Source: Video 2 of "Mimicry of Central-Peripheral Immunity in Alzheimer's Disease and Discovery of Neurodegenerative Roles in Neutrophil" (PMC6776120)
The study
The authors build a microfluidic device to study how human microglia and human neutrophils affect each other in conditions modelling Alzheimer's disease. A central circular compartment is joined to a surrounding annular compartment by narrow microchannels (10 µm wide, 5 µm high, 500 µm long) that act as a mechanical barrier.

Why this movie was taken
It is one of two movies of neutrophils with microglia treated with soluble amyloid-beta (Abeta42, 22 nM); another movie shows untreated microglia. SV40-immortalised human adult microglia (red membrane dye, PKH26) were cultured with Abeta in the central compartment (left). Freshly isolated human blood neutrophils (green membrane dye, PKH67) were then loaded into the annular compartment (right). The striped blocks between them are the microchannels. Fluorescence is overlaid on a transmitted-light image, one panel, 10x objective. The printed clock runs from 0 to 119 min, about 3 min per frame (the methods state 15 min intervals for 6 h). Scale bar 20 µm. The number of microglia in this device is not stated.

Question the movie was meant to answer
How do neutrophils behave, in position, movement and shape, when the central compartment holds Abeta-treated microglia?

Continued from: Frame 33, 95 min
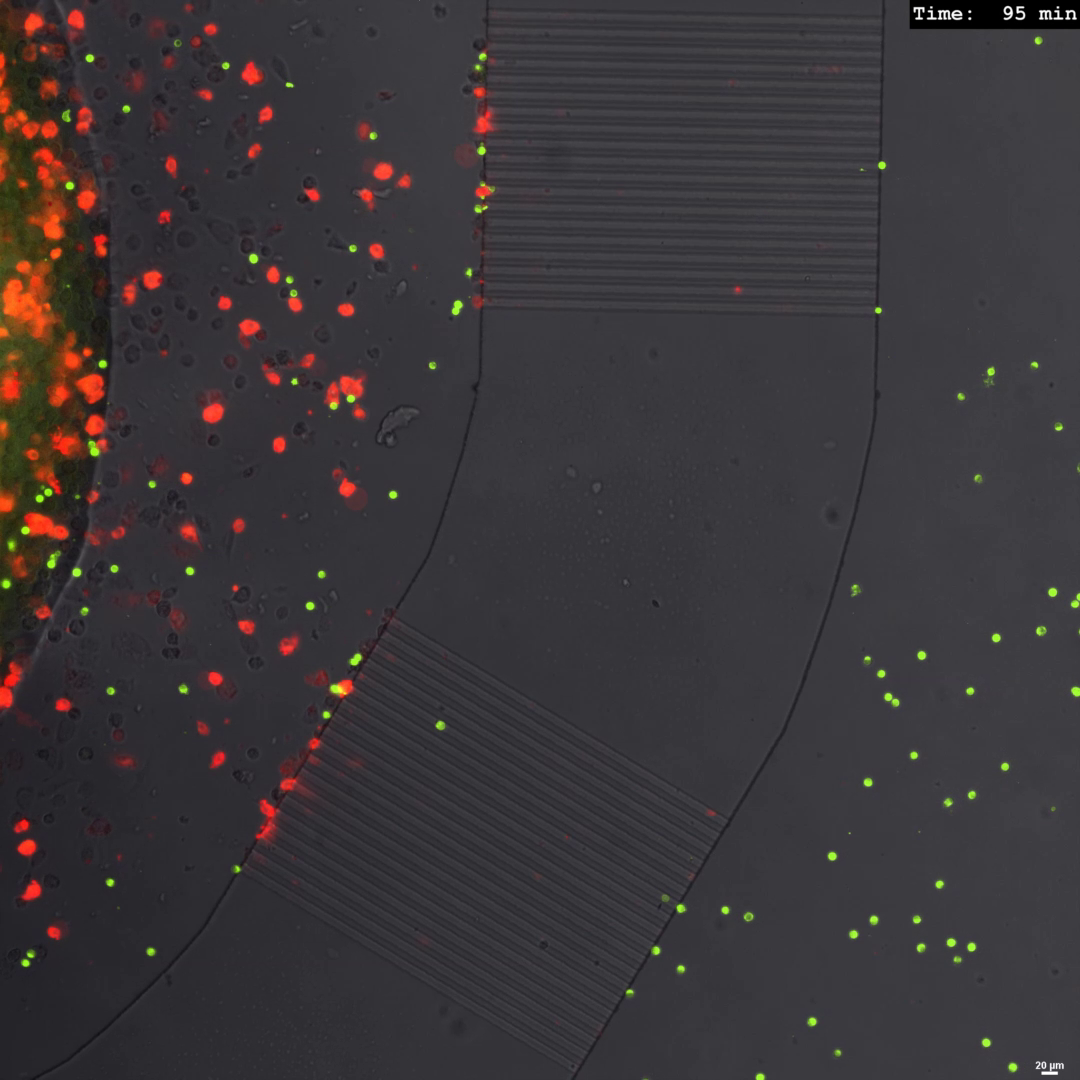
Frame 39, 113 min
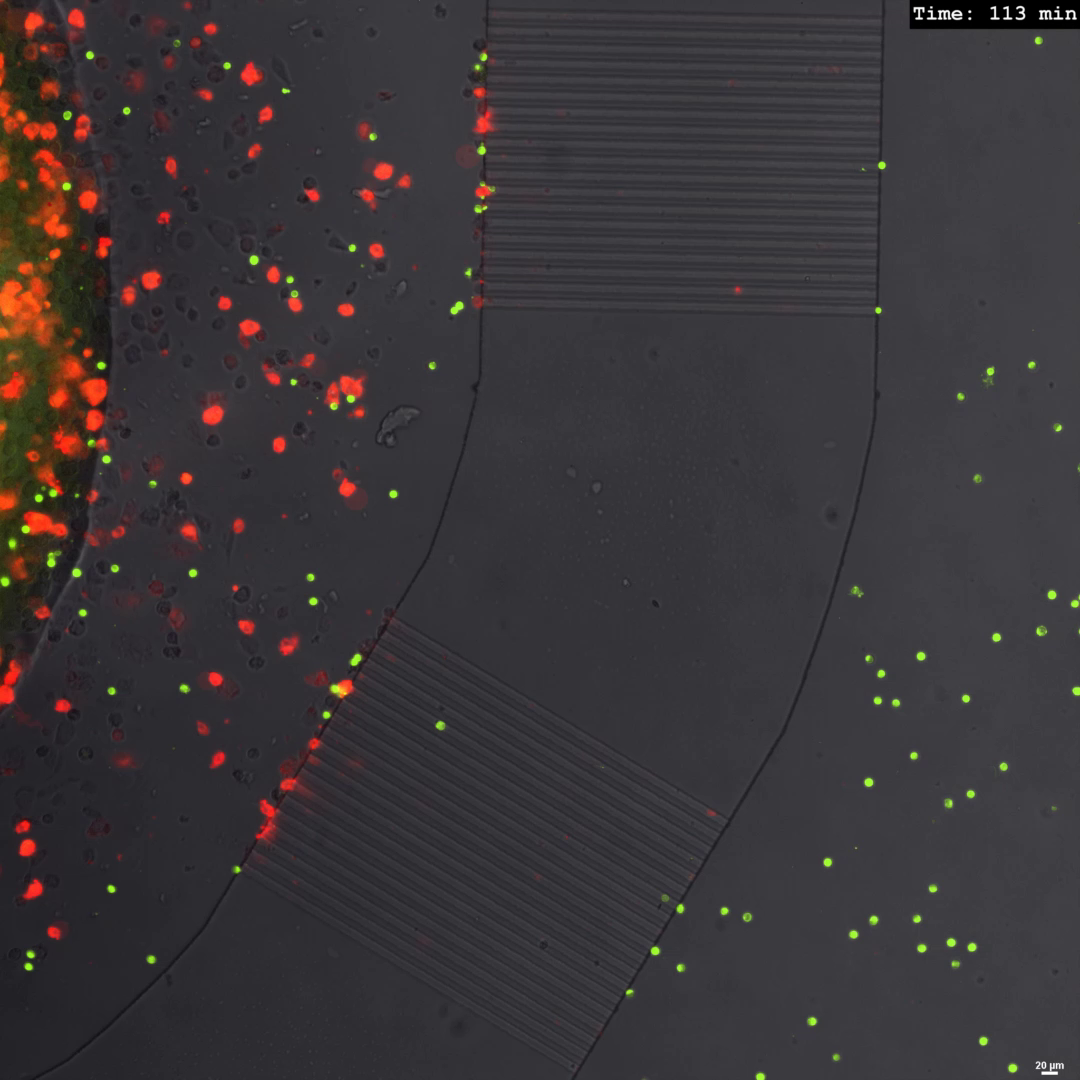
The neutrophils stay largely arrested and none completes a crossing, so this late period shows no fresh recruitment toward the Abeta-treated microglia. Most of the few position changes appear between 98 and 113 min. They average only about 1 µm/min, but the recording is blank from 101 to 110 min, so brief bursts could be hidden.

At the edge of the dense microglial centre, two touching PKH67-labelled cells separate to about 25 µm, one moving outward. Another neutrophil, near the lower block, shifts about 12 µm inward while a neighbour barely moves, and one irregular cell rounds up. These differing directions fit residual local motility better than a common inward pull, but loosened adhesion with weak drift could do the same.

In the ring, one of a pair moves about 14 µm toward the barrier, and several others shift about 10 µm in a similar direction, probably drift. Mouth and mid-channel cells remain stuck. A few central microglia shift slightly, without an evident response to neutrophils.

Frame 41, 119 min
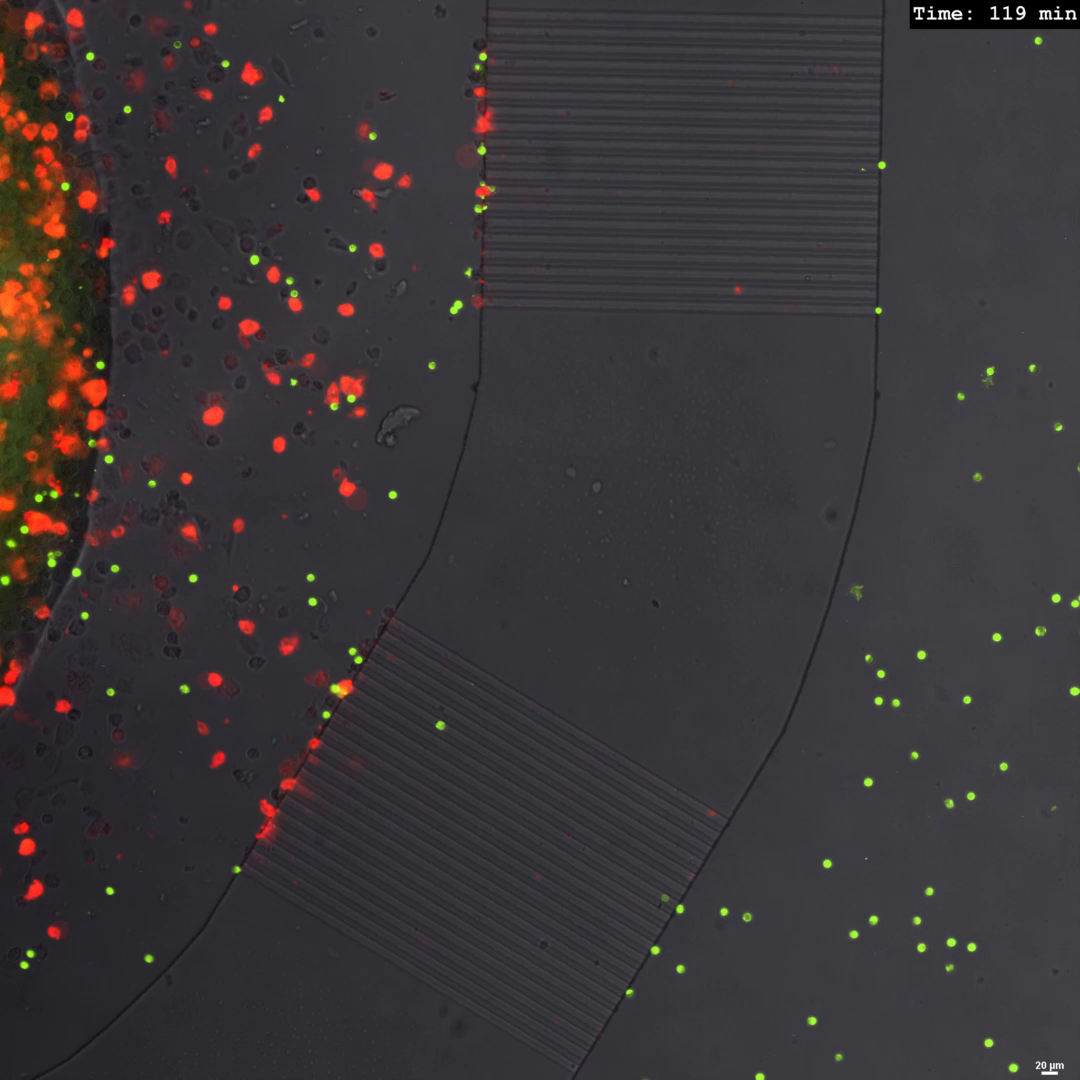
The neutrophils end the recording arrested: none visibly enters or completes a channel, and the mid-channel and outer-mouth cells stay where they were. Only small local adjustments remain. At an inner mouth of the lower block, a tightly apposed PKH67-labelled pair begins to separate by 116 min, and the cells become two distinct round bodies, so they were probably only loosely attached. Among the microglia near the upper block, one irregular neutrophil shortens and shifts about 10 µm, perhaps retracting its rear or simply loosening its hold.

Ring neutrophils shift by at most about 8 µm, some away from the barrier, so the shared drift I suggested last time is not sustained. The microglia show no clear response.

Crossed neutrophils thus remain near Abeta-treated microglia, mostly rounded and nearly still. Retention by microglial signals could explain this, but so could adhesion, declining cell health or absent flow, and only the untreated device can test Abeta's role.

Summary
Neutrophils crawl by pushing an actin-rich front forward and contracting the rear, and must deform to enter 5 µm high channels. Signals from Abeta-treated microglia could attract them, but no signal was measured here. At 0 min about four already lay among the microglia, with others in or at the channels. Until 59 min they entered unevenly: some crawled at about 5 to 25 µm/min, turned or paused, compatible with the 18 ± 5 µm/min reported for chemotaxing human neutrophils in channels (PMC2912851). Others apparently jumped hundreds of micrometres in one interval, probably pushed by fluid. Ring cells lost their irregular outlines between about 30 and 47 min. From 41 to 62 min several reached the inner mouths and some spread among the microglia, bringing the count there to about 14. At 65 min the channels nearly emptied and about forty neutrophils lay at or beyond the inner mouths, too abruptly for crawling; a pressure pulse or unrecorded gap is likely. They redistributed until about 71 min, some reaching the dense microglial centre. From 80 to 119 min (blank from 101 to 110 min) most stayed round and nearly still, and none completed a crossing. Microglia showed no clear response.

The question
Partly. In position, neutrophils move from the ring and channels into the microglial compartment and remain there (0, 53, 80 and 119 min). In movement, individual crawling and turning occur early (12 to 59 min), but shared ring drift and the 65 min influx make transport hard to separate from chemotaxis. In shape, irregular and elongated ring cells (0 to 26 min) give way largely to compact, round ones (38 to 47 min, and on to 119 min). The companion movie with untreated microglia shows no neutrophil reaching the microglia in 66 min, despite more than 100 in its ring, although one sits in mid-channel unmoved and another stretches into a channel. That favours recruitment by Abeta-treated microglia. However, it has only five frames, and its ring cells show no shared drift, so different flow could also explain the contrast. Cell-free controls and matched flow are still needed.

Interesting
1. Ring neutrophils round up without visible microglial contact, mostly between about 30 and 47 min, well before the mass influx. Neutrophils beside untreated microglia also become more compact, their footprint falling by about a quarter in 66 min, though their outlines change less. Abeta may therefore not be needed; lost polarity, weak adhesion or declining health could explain it. I am confident of the rounding, not the cause. Test with actin and viability reporters, cell-free devices and fresh chemoattractant.

2. Channel neutrophils creep or stall, then apparently leap (50, 53 and 56 min). They may plug channels until pressure frees them. In the other Abeta movie a long-stuck channel cell is also gone at 65 min and new ring cells appear by 68 min. If both fields are in one device, this supports a device-wide pressure disturbance. Confidence is moderate, since cells were matched across frames. Test with second-scale imaging, tracer beads and pressure-balanced reservoirs.

3. One fast transit leaves a thin PKH67-labelled streak (53 to 62 min), and a slow channel cell becomes a beaded streak; both are gone when the channels empty at 65 min. They could be membrane torn from anchored rears, which might carry signals to followers, or stretched cells. Confidence in shed membrane is low to moderate. Test with an integrin blocker, a second membrane marker and nuclear dye.

